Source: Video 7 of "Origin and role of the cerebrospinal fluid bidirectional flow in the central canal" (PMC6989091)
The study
The authors inject fluorescent beads into the brain ventricles of zebrafish embryos at about 30 hours post fertilization, film them in the central canal of the spinal cord, and study what drives CSF motion and transport there, using imaging, mutants and modelling.

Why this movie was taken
Most recordings used paralysed embryos. This is the second example (label: "Contracting embryo # 2") of an embryo held in agarose but not paralysed, so it can twitch spontaneously. Probably wild type; the caption does not say. Single panel, side view, greyscale, spinning disk microscope. Bright spots are the injected beads (20 nm, green fluorescent) in the CSF. Labels mark the central canal and the notochord below it. Rostral is left, caudal right, dorsal up, ventral down. Scale bar 20 µm. The printed clock runs from 0.00 to 9.70 s. The caption says acquired at 10 Hz, replayed at 25 fps; this does not fit 235 frames in 9.70 s, so the true frame interval is uncertain.

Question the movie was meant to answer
How do the beads in the canal move over time, and does their motion change when the embryo contracts?

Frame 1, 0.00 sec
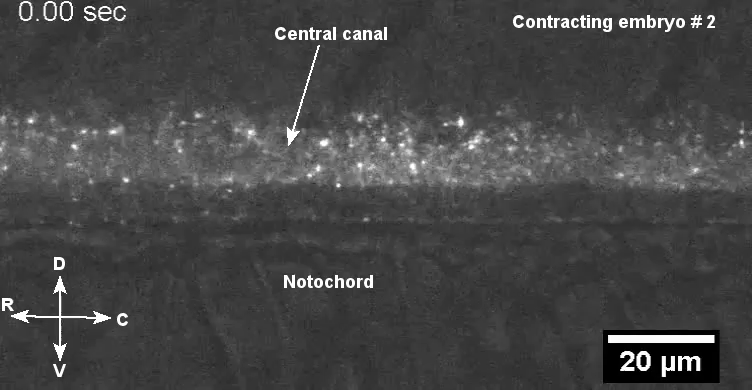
The central canal is the CSF-filled lumen of the spinal cord, and here it carries beads that have travelled caudally from the injected brain ventricles. An even haze fills roughly 9 µm above the canal floor, whereas compact spots continue some 5 µm farther dorsally. The bead band is therefore about 14 µm tall, but the open lumen may be only its ventral, hazy part, with the dorsal spots on the wall or in tissue. Single 20 nm beads are below optical resolution, so the brightest spots are probably clusters and the haze dispersed or out-of-focus beads. The dark strip between the canal's sharp ventral edge and the notochord is probably mostly floor plate. A few spots ventral to the canal may be beads outside the lumen.

In other work on embryos of this age, motile cilia, concentrated ventrally, drive CSF caudally along the canal floor, with a rostral return flow dorsally (PMC6143598). This steady circulation carries particles and signals along the body. Because this embryo is not paralysed, its motor circuits can still trigger trunk muscle twitches. These could squeeze or displace the canal and push fluid along it, adding brief, large flows to the ciliary one.

For now the embryo is probably between twitches: the canal lies straight and most beads are compact spots rather than streaks. One frame cannot show flow direction or speed, so the ciliary pattern remains to be tested.

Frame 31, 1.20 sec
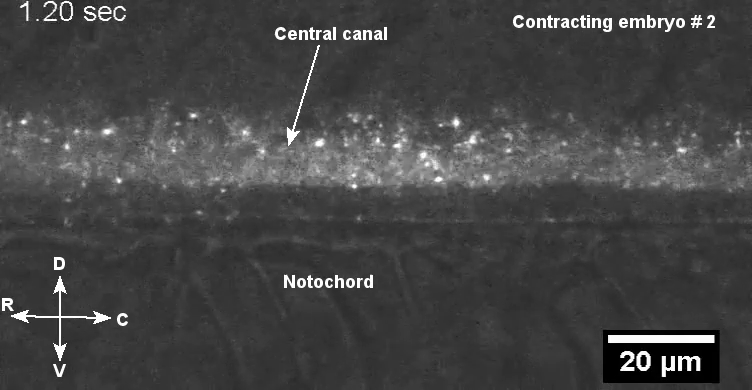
CSF is streaming caudally through the ventral half of the canal. In the mid-field, beads within about 3 µm of the floor typically advance near 10 µm/s on the printed clock and those 4-7 µm above it at 5-7 µm/s (about 4 and 2.5 at 10 Hz). Clusters differ: one near the floor covers about 12 µm in 1.1 s, while a few against the wall barely move. This supports the ventral half of the expected ciliary circulation, though the cilia are unseen.

Moving beads lie within roughly 8 µm of the floor. The bright dorsal spots keep their arrangement, shifting about 1 µm rostrally together with the spots ventral to the canal, so they are probably stuck to canal walls or lodged in tissue and cannot report a return flow. In the caudal third, some beads 4-7 µm above the floor drift rostrally at a few µm/s while mid-field beads go caudally, a first hint of return flow inside the lumen.

No twitch occurs, as the canal stays straight and similarly wide. The shared rostral shift slows over the interval, and notochord cell borders sharpen, so the trunk may be settling after an earlier contraction; passive drift is equally possible.

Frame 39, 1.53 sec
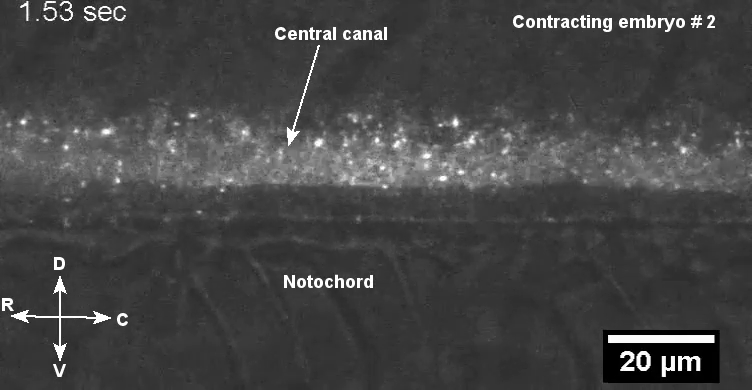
CSF keeps carrying beads caudally, at about 6-10 µm/s on the printed clock (2.5-4 at 10 Hz), both within 3 µm of the floor and 4-7 µm above it, and along most of the field. Individual clusters fall on both sides of this: a bright one 1-2 µm above the ventral wall advances just under 1 µm in uneven small steps, while others cover 2-3 µm over the interval. Wall drag or transient adhesion probably explains the slow ones, and unseen ventral cilia are the likely drivers.

Tissue motion does not explain this advance: the dorsal spots and a spot at the notochord border stay almost still. The shared rostral shift has nearly ended, the canal remains straight and equally wide, and no bead surge appears, so the trunk looks quiet. Spots along the floor also brighten and fade, probably as beads cross the focal plane. Rostral return flow is not evident in this short interval, even in the caudal third.

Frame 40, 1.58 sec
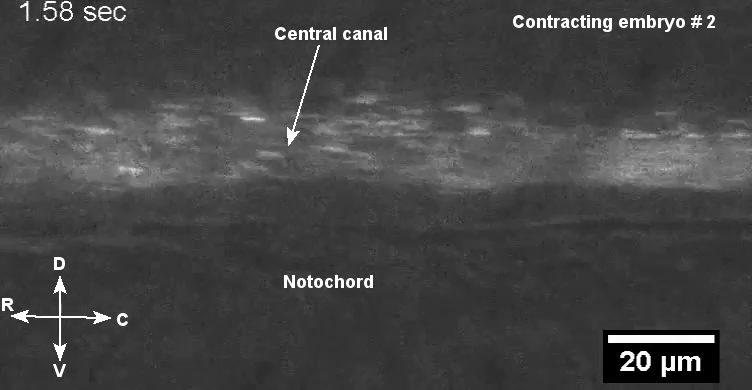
The trunk has probably just twitched: motor neurons would have fired the muscle flanking the spinal cord, jerking cord and notochord together. Within 0.05 s on the printed clock, compact beads become streaks about 4-5 µm long, mostly along the body axis. If each streak is the path of one bead during an exposure no longer than that interval, the beads moved at about 100 µm/s or more (about 45 µm/s or more at 10 Hz), far above the 1.5-2.5 µm/s floor transport.

Much of this is tissue motion, because dorsal beads I took to be stuck streak too, and notochord cell borders and its dorsal edge blur or vanish. The haze becomes patchy, dim mid-field and bright caudally, as if the canal had tilted partly out of focus; local squeezing and redistribution of CSF could also contribute. Streaks alone do not give direction, so CSF flow relative to the walls, though likely, is not yet shown. Bead positions after the tissue settles will test it.

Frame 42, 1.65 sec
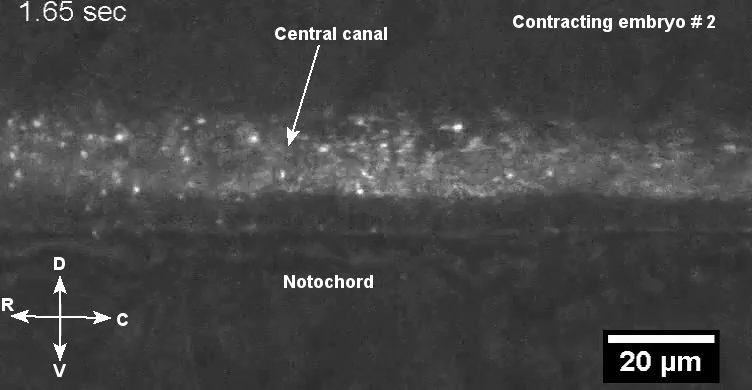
The trunk is still being swung by the probable twitch, but the motion turns from axial to oblique and then slows. Streaks about 4-7 µm long run from dorsal-rostral to ventral-caudal in the middle and caudal canal, while many rostral beads are already compact. Spinal cord and notochord are therefore not moving as one rigid block; the trunk is probably bending or pivoting. By the end most beads are compact, with short axial streaks remaining, and the canal floor lies roughly 1-3 µm more ventral, most clearly mid-field. The notochord's dorsal border has shifted ventrally too, supporting tissue displacement.

The haze has reversed, brightening mid-field and dimming caudally. Moving that much CSF tens of micrometres so quickly seems less likely than the canal tilting through the focal plane, though squeezing could contribute. A CSF surge relative to the walls remains unproven: the bead pattern has changed too much for individual beads to be matched reliably. Fuzzy notochord cell borders suggest the tissue has not yet regained its resting position.

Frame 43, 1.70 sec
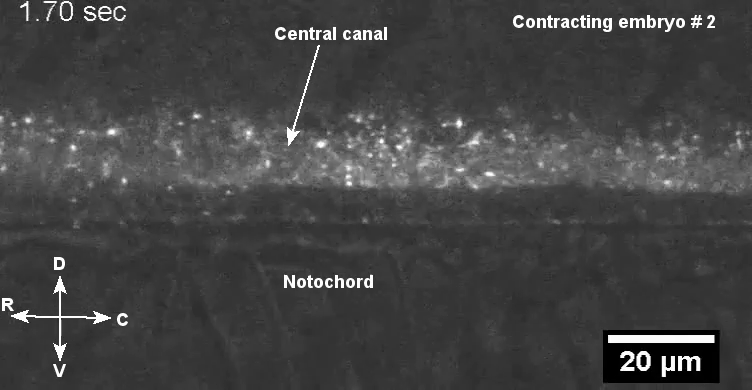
The trunk is rebounding from the probable twitch, carrying spinal cord and notochord back dorsally, probably through muscle relaxation and elastic recoil. The canal floor rises about 1.5 µm and spots at the notochord's dorsal border rise with it, recovering much of the earlier ventral displacement. Notochord cell borders reappear, so motion is slowing or that tissue is back in focus.

The return is not rigid. Bright dorsal beads mid-field keep their arrangement and move under 1 µm, mostly dorsally, whereas the notochord-border spots below them also move about 1.6 µm rostrally. Rostral dorsal beads shift rostrally more than mid-field ones, so the tissue is probably rotating and stretching slightly.

A floor cluster that can probably be matched moves about 2 µm rostrally, little more than the notochord-border spots, so most of its motion is tissue displacement. A modest rostral CSF surge, opposite to the earlier floor flow, remains possible, but bead patterns away from the dorsal wall change too much to confirm it.

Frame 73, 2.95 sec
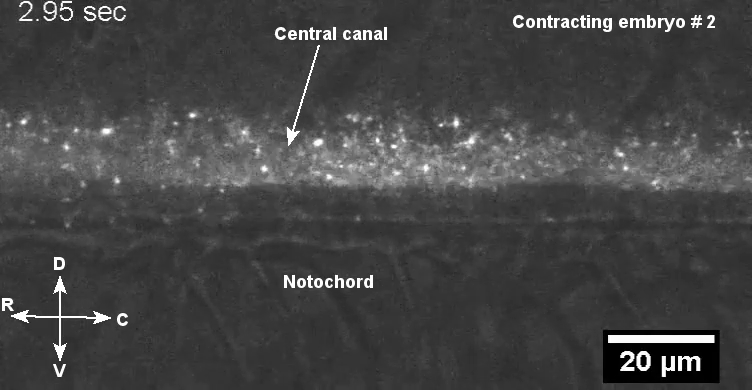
With the trunk back near rest after the probable twitch, CSF surges rostrally along the middle and caudal canal, against its earlier flow. One ventral mid-field cluster goes about 11 µm rostrally in 0.3 s, starting near 50 µm/s on the printed clock (20 at 10 Hz), then stops; one in the caudal third goes about 7 µm in 0.45 s, and several others move the same way. Over the same time spots at the notochord border and dorsal beads creep well under 1 µm, so fluid is moving relative to the walls.

The surge fades mid-field by about 2.1 s but lingers at about 9 µm/s, 4-7 µm above the floor, in the caudal third. Viscosity would stop fluid in so narrow a canal almost at once, so some pressure must persist, perhaps because the squeezed canal or ventricles refill elastically. In the rostral third, flow turns caudal again by about 2.0 s, at 5-10 µm/s near the floor. Flow thus converges mid-field in the focal plane; exchange with other planes or widening of the canal could absorb it.

The tissue itself settles smoothly: rostral dorsal beads creep about 1 µm rostrally, mid-field ones about 0.5 µm, mostly by 2.33 s, and notochord borders sharpen.

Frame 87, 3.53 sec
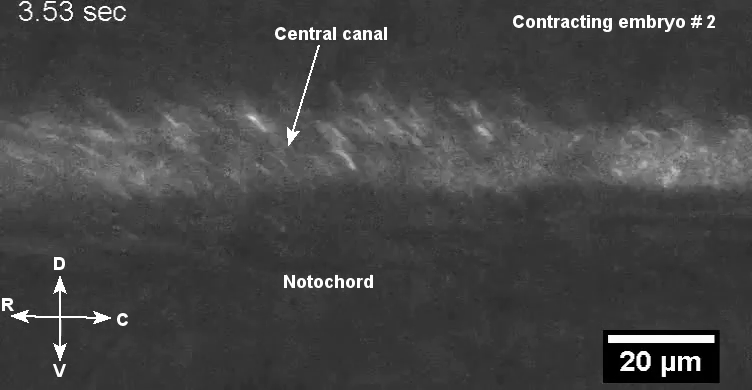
CSF motion is patterned by place and height before the trunk probably twitches a second time. In the rostral third beads run caudally again at about 7-9 µm/s on the printed clock, and two clusters in the ventral half farther caudal advance about 2 and 3 µm. Higher up, 4-7 µm above the floor, beads still move rostrally, at about 4 µm/s mid-field and 6 µm/s in the caudal third. Dorsal beads and notochord-border spots are almost still. Ciliary floor flow therefore seems to be recovering while rostral flow persists above it, either the expected return flow or the last of the first surge; the cilia remain unseen.

By 3.49 s dorsal beads jump about 3-5 µm rostrally, and by 3.53 s beads become oblique streaks about 3-5 µm long and notochord borders vanish, nearly 2 s on the printed clock after the first event. This recurrence supports repeated muscle contractions. Streaks run dorsal-rostral to ventral-caudal, shallower rostrally, steeper mid-field and weakest caudally, so the trunk is probably bending or pivoting again. Dorsal beads streak too, so tissue motion explains much of this, and CSF flow cannot be separated from it yet.

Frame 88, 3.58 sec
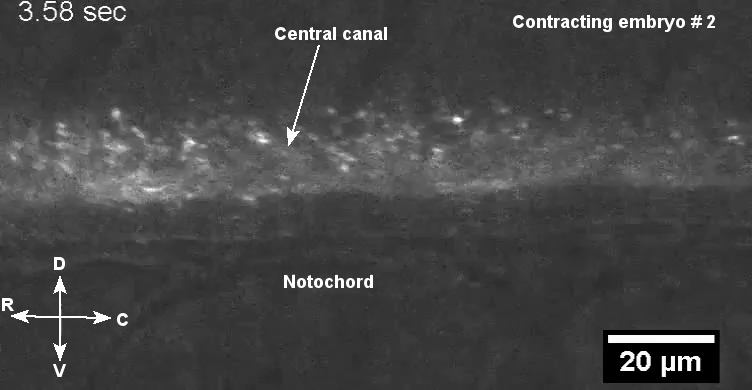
The second probable twitch is already slowing, leaving the trunk displaced and slightly bent or tilted. Within 0.05 s most oblique streaks shorten to compact spots, especially among dorsal beads. The canal floor slopes, lying about 2-3 µm more ventral rostrally than caudally, so the cord is again not moving as one rigid block. Notochord cell borders remain indistinct, suggesting that this tissue is still moving or out of focus.

The haze dims caudally and strengthens along the rostral floor, much as after the first twitch. This repetition favours tissue carrying the canal through the focal plane as its main cause, though squeezing could add to it.

Rostrally, near the floor, a bright streak about 4 µm long runs along the body axis while many dorsal beads are compact. CSF may therefore still be moving relative to the wall there, but local tissue shear or a row of beads could look the same, and its direction is unknown. Bead patterns have changed too much for reliable matching, so it is still open whether this twitch drives a surge as the first one did.

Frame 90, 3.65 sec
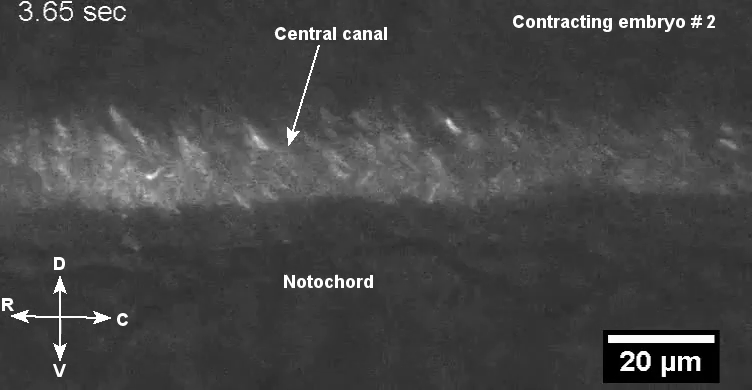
The trunk has not finished its second probable twitch: the compact beads I read as slowing marked only a brief pause. By 3.60 s beads streak obliquely again, and by 3.65 s the streaks are mostly 3-6 µm long and steeper, running dorsal-rostral to ventral-caudal, though shallower at the caudal end. The canal floor meanwhile drops about 1-2 µm ventrally mid-field and caudally, so the cord is being swung ventrally and unevenly, much as in the first event. A second muscle burst, a continuing contraction or elastic rebound could drive this phase.

Tissue motion still explains most of it, since dorsal beads streak and a faint spot ventral to the canal streaks in the same direction. One rostral, mid-height bead differs: it leaves a short hook tilted against its neighbours. It may be moving with CSF relative to the wall, perhaps in a local swirl, but overlapping beads could look the same. While the tissue is moving this fast, any CSF surge is hidden.

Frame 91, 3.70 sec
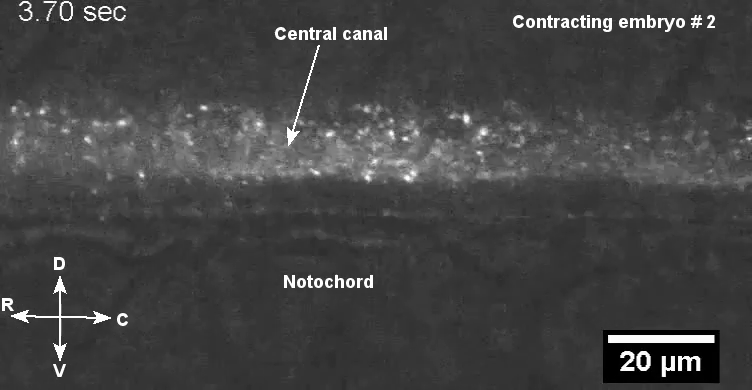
The trunk is springing back from the second probable twitch, returning spinal cord and notochord dorsally much as after the first, presumably through muscle relaxation and elastic recoil. The canal floor rises roughly 4 µm rostrally and mid-field but only about 2 µm caudally. Two spots ventral to the rostral canal keep their spacing and can probably be matched, moving about 5-6 µm rostrally and 4-5 µm dorsally, so tissue alone travels near 140 µm/s on the printed clock. That path parallels the oblique streaks at 3.65 s, so some I attributed to the ventral swing may already have recorded this return.

Most beads are compact again and notochord borders reappear, so motion is slowing, though short rostral streaks remain. The bead band also looks shallower, near its original 14 µm, probably because motion blur had widened it rather than because the lumen narrowed. Inside the canal, beads cannot be matched across this step, so any CSF flow driven by this twitch must be judged once the tissue slows.

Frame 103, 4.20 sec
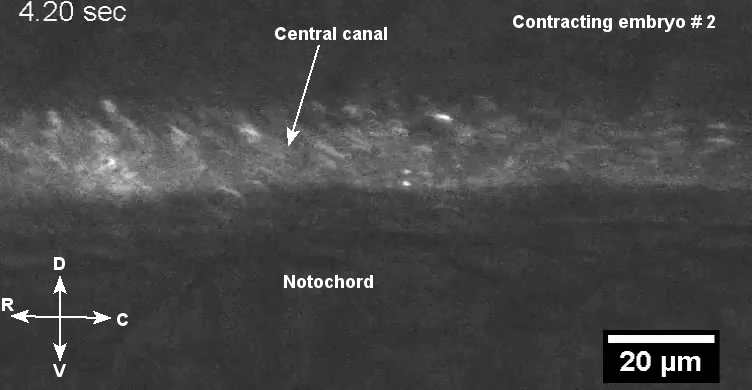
The trunk settles from the second probable twitch while CSF surges caudally, until a third twitch jerks it. Recoil had slightly overshot: rostral beads drop about 1 µm ventrally by 3.78 s, then shift rostrally by 3.85 s, about 2 µm near the dorsal wall and 3 µm ventral to the canal, so the tissue shears. Only 0.5-1 µm of creep follows.

Mid-field beads in the ventral half move the other way. One goes about 7 µm caudally between 3.74 and 4.02 s and another about 13 µm between 3.78 and 4.10 s, and the flow there runs near 20-25 µm/s on the printed clock (8-10 at 10 Hz), with about 10 µm/s in the caudal third. Tissue recoil is rostral, so this is CSF moving relative to the walls, caudal this time whereas the first twitch was followed by a rostral surge. Rostral mid-height and floor beads that follow the tissue gradient are probably stuck to the walls.

By 4.20 s, steep oblique streaks appear rostrally, shallowing to nearly axial caudally, and notochord borders vanish. Coming only about 0.65 s after the second event's onset, this may be a paired or alternating contraction.

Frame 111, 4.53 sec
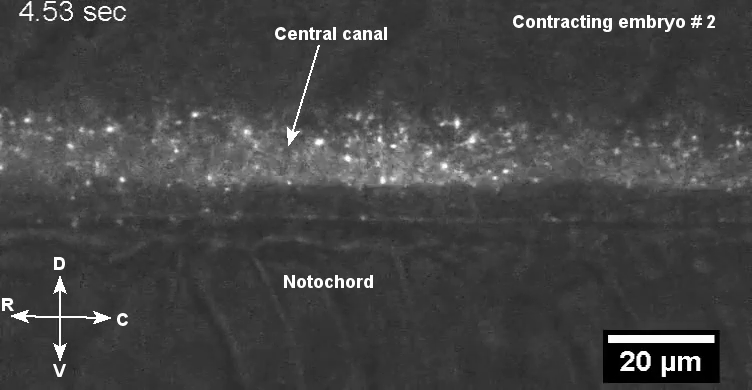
The third probable twitch is brief, and CSF shoots caudally as the trunk springs back. Streaks are already shortening by 4.23 s while the cord is still displaced. By 4.33 s the beads are compact, notochord cell borders have returned, and the canal floor has risen roughly 2-3 µm rostrally and mid-field but little caudally, so the trunk again moves unevenly. The haze shifts from rostral to mid-field, consistent with the canal tilting back through the focal plane.

Inside the canal a bright mid-field cluster about 3-4 µm above the floor runs about 15 µm caudally between 4.28 and 4.53 s, near 70 µm/s at first on the printed clock (30 at 10 Hz) and then slowing. Neighbouring ventral beads also move caudally, mostly at 10-30 µm/s. Tissue goes the other way and far less: dorsal beads creep 0.5-1 µm rostrally and spots below the canal about 1.5 µm, repeating the earlier shear gradient. The twitch therefore moves CSF along the canal, not only the tissue. Pressure left by the contraction, or elastic refilling of a squeezed stretch, probably drives this flow; the ciliary flow seen before twitches is several times slower.

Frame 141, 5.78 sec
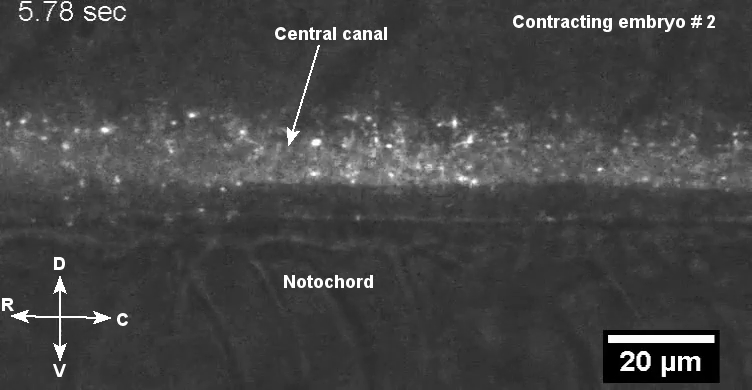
The surge after the third probable twitch dies away, leaving CSF in the canal moving caudally at a steadier pace. Mid-field flow falls from about 10-14 µm/s at 4.53-4.75 s to 5-7 µm/s after 5.2 s on the printed clock. The cluster that shot caudally after the twitch can still be followed: it covers a further 18 µm or so by 5.78 s, 3-4 µm above the floor, passing from mid-field into the caudal third, where flow stays near 10 µm/s. One twitch can therefore help carry a particle tens of micrometres.

Tissue recoil cannot produce this motion, because dorsal beads, floor-plate spots and notochord-border spots creep only about 0.5-1 µm, and rostrally. Nearly the whole moving layer goes caudally, even 4-7 µm above the floor, as expected if fading contraction-driven flow is added to the ciliary one. By the end of the interval, ventral cilia, unseen here, may supply most of it. Dorsal beads keep their arrangement because they are probably fixed, so they say nothing about return flow.

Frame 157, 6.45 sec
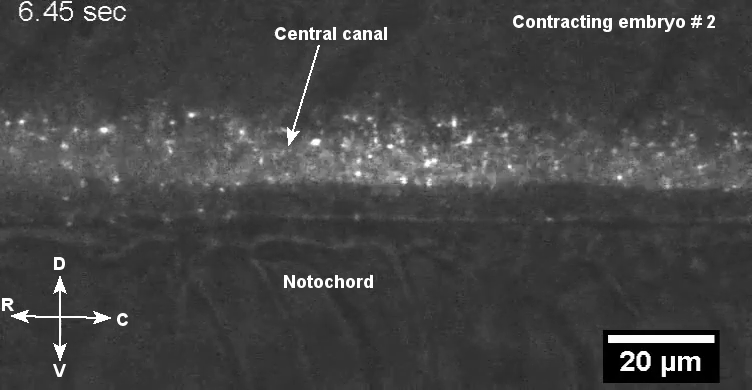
With the trunk at rest, the expected two-way circulation reappears: CSF moves caudally near the canal floor and, in the caudal third, rostrally above it. The cluster carried there since the third twitch advances about 4 µm more by 6.45 s while sinking roughly 1.5 µm toward the floor, and slows from about 10 µm/s to a few µm/s on the printed clock, as wall drag would predict. Mid-field beads within 3 µm of the floor keep going caudally near 9 µm/s (about 4 at 10 Hz). Dorsal beads and notochord-border spots creep less than 0.5 µm, so tissue motion cannot explain this. Ventral cilia, unseen here, are the likely drivers.

About 4-7 µm above the floor, beads in the caudal third drift rostrally at about 5 µm/s. Mid-field at this height shows no clear net direction: one bright cluster moves about 1 µm caudally, stalls, then drifts back about 1 µm rostrally. It may sit near the level where axial flow reverses. Return flow was overridden just after the twitch, when this upper layer also moved caudally.

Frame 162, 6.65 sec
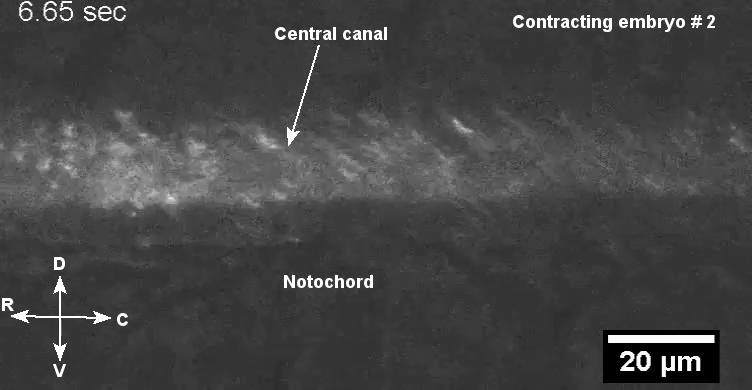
The trunk probably twitches a fourth time, about 2.3 s after the third, and now rocks back and forth rather than making one swing and recoil. Two or three bright dorsal beads, tentatively matched by their spacing, shift about 4-5 µm rostrally by 6.48 s, some 10 µm caudally by 6.53 s, pause, then move 6-7 µm rostrally by 6.60 s and 2-3 µm caudally by 6.65 s. Alternating muscle bursts on the two sides could cause this, but so could elastic rebound, sampled too coarsely to tell apart.

By 6.65 s the canal floor lies about 3 µm more ventral rostrally, and the notochord border there about 4 µm. The haze concentrates rostrally again, as expected if the canal tilts through focus.

At 6.58 s a mid-field dorsal bead stays compact while beads beneath it streak almost axially near the floor. CSF may be moving relative to the dorsal wall, but tissue shear could do the same, so flow during the twitch itself cannot be read and ciliary flow is masked.

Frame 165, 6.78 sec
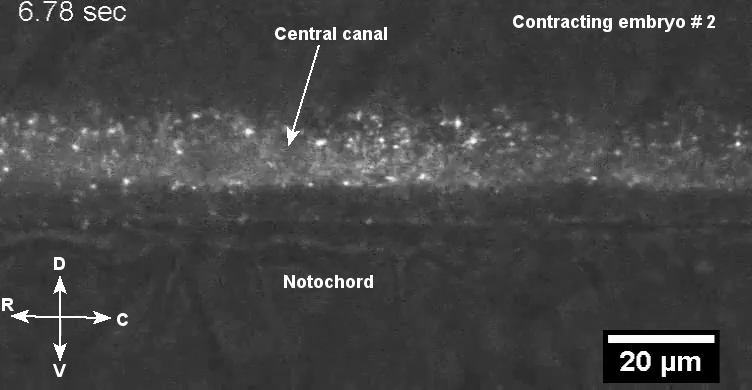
The trunk springs back from the fourth probable twitch, presumably through muscle relaxation and elastic recoil, and has nearly stopped by 6.78 s. The canal floor rises about 3-4 µm rostrally and somewhat less farther caudally, notochord borders reappear, and the haze moves from rostral to mid-field, consistent with the canal returning through focus.

The recoil shears the tissue, and its layers settle at different times. Bright mid-field dorsal beads move about 2-3 µm rostrally by 6.70 s, then ease back about 1.5 µm caudally by 6.78 s. Spots just below the canal keep moving rostrally, by about 2 µm or more per step in the rostral half. Rostral floor beads, tentatively matched, go about 1.5-2 µm rostrally over the last step.

This gradient continues outside the lumen, so tissue shear can explain much of the bead motion, including the streaks beneath a compact dorsal bead at 6.58 s. Mid-field floor beads change too much between frames to be matched in one way only, so CSF flow at this moment is not resolved.

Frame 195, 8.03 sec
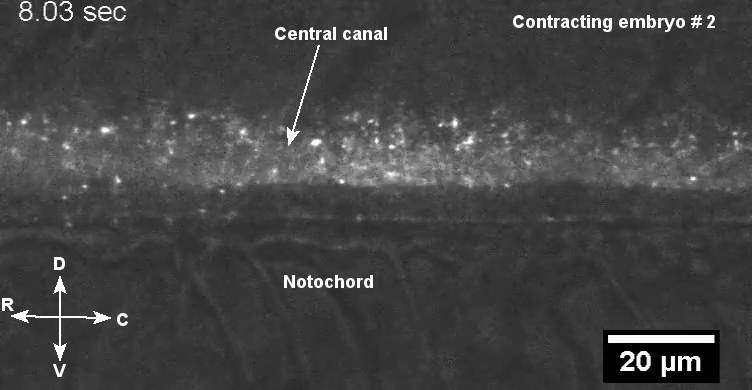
CSF surges caudally after the fourth probable twitch, then relaxes to its resting flow. Mid-field beads near the floor run at about 30-35 µm/s on the printed clock just after 6.78 s (near 14 at 10 Hz); one ventral cluster covers about 12 µm between 6.82 and 7.11 s. By 7.2-7.5 s the flow has fallen to 7-9 µm/s, the usual resting pace. In the caudal part of the canal, a bright floor cluster that is probably the same one throughout advances unevenly but always caudally, about 18 µm in total, averaging nearly 15 µm/s.

Tissue recoil runs the other way and is small: a notochord-border spot creeps about 2 µm rostrally, half of it by 6.98 s, and mid-field dorsal beads only about 0.5 µm. Notochord cell borders sharpen as motion fades.

As after the third twitch, fast caudal flow decays over about half a second, so lingering pressure or elastic refilling probably drives it, and the unseen ventral cilia then sustain the slower transport. No clear rostral return flow is visible in the upper lumen during this interval.

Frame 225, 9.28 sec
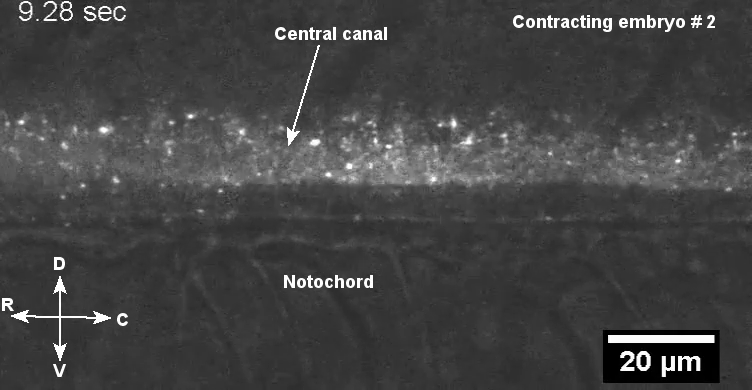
The trunk stays quiet, and two-way circulation returns. Notochord-border spots, floor-plate spots and dorsal beads creep only about 0.3 µm rostrally, so the shear left by the fourth twitch has nearly relaxed.

Mid-field ventral flow is caudal at about 6-9 µm/s on the printed clock. A bright cluster about 3-5 µm above the floor moves about 3.5 µm caudally between 8.65 and 9.28 s, near 6 µm/s (about 2.5 at 10 Hz). Its neighbour, about 2 µm above the floor, goes only about 1 µm after 8.85 s, as wall drag or transient contact would predict.

In the caudal third, the bright cluster that had travelled caudally along the floor rises from about 2 to 4 µm above it by 8.5 s and reverses. It then drifts rostrally about 3 µm by 8.87 s, hesitates, and resumes. Other beads at that height also tend rostrally, at about 4-8 µm/s. One particle thus rides the floor flow out and starts back in the layer above, as ciliary circulation or a local vortex predicts. The dorsal beads hold their arrangement because they are probably fixed to tissue, so they do not test this return.

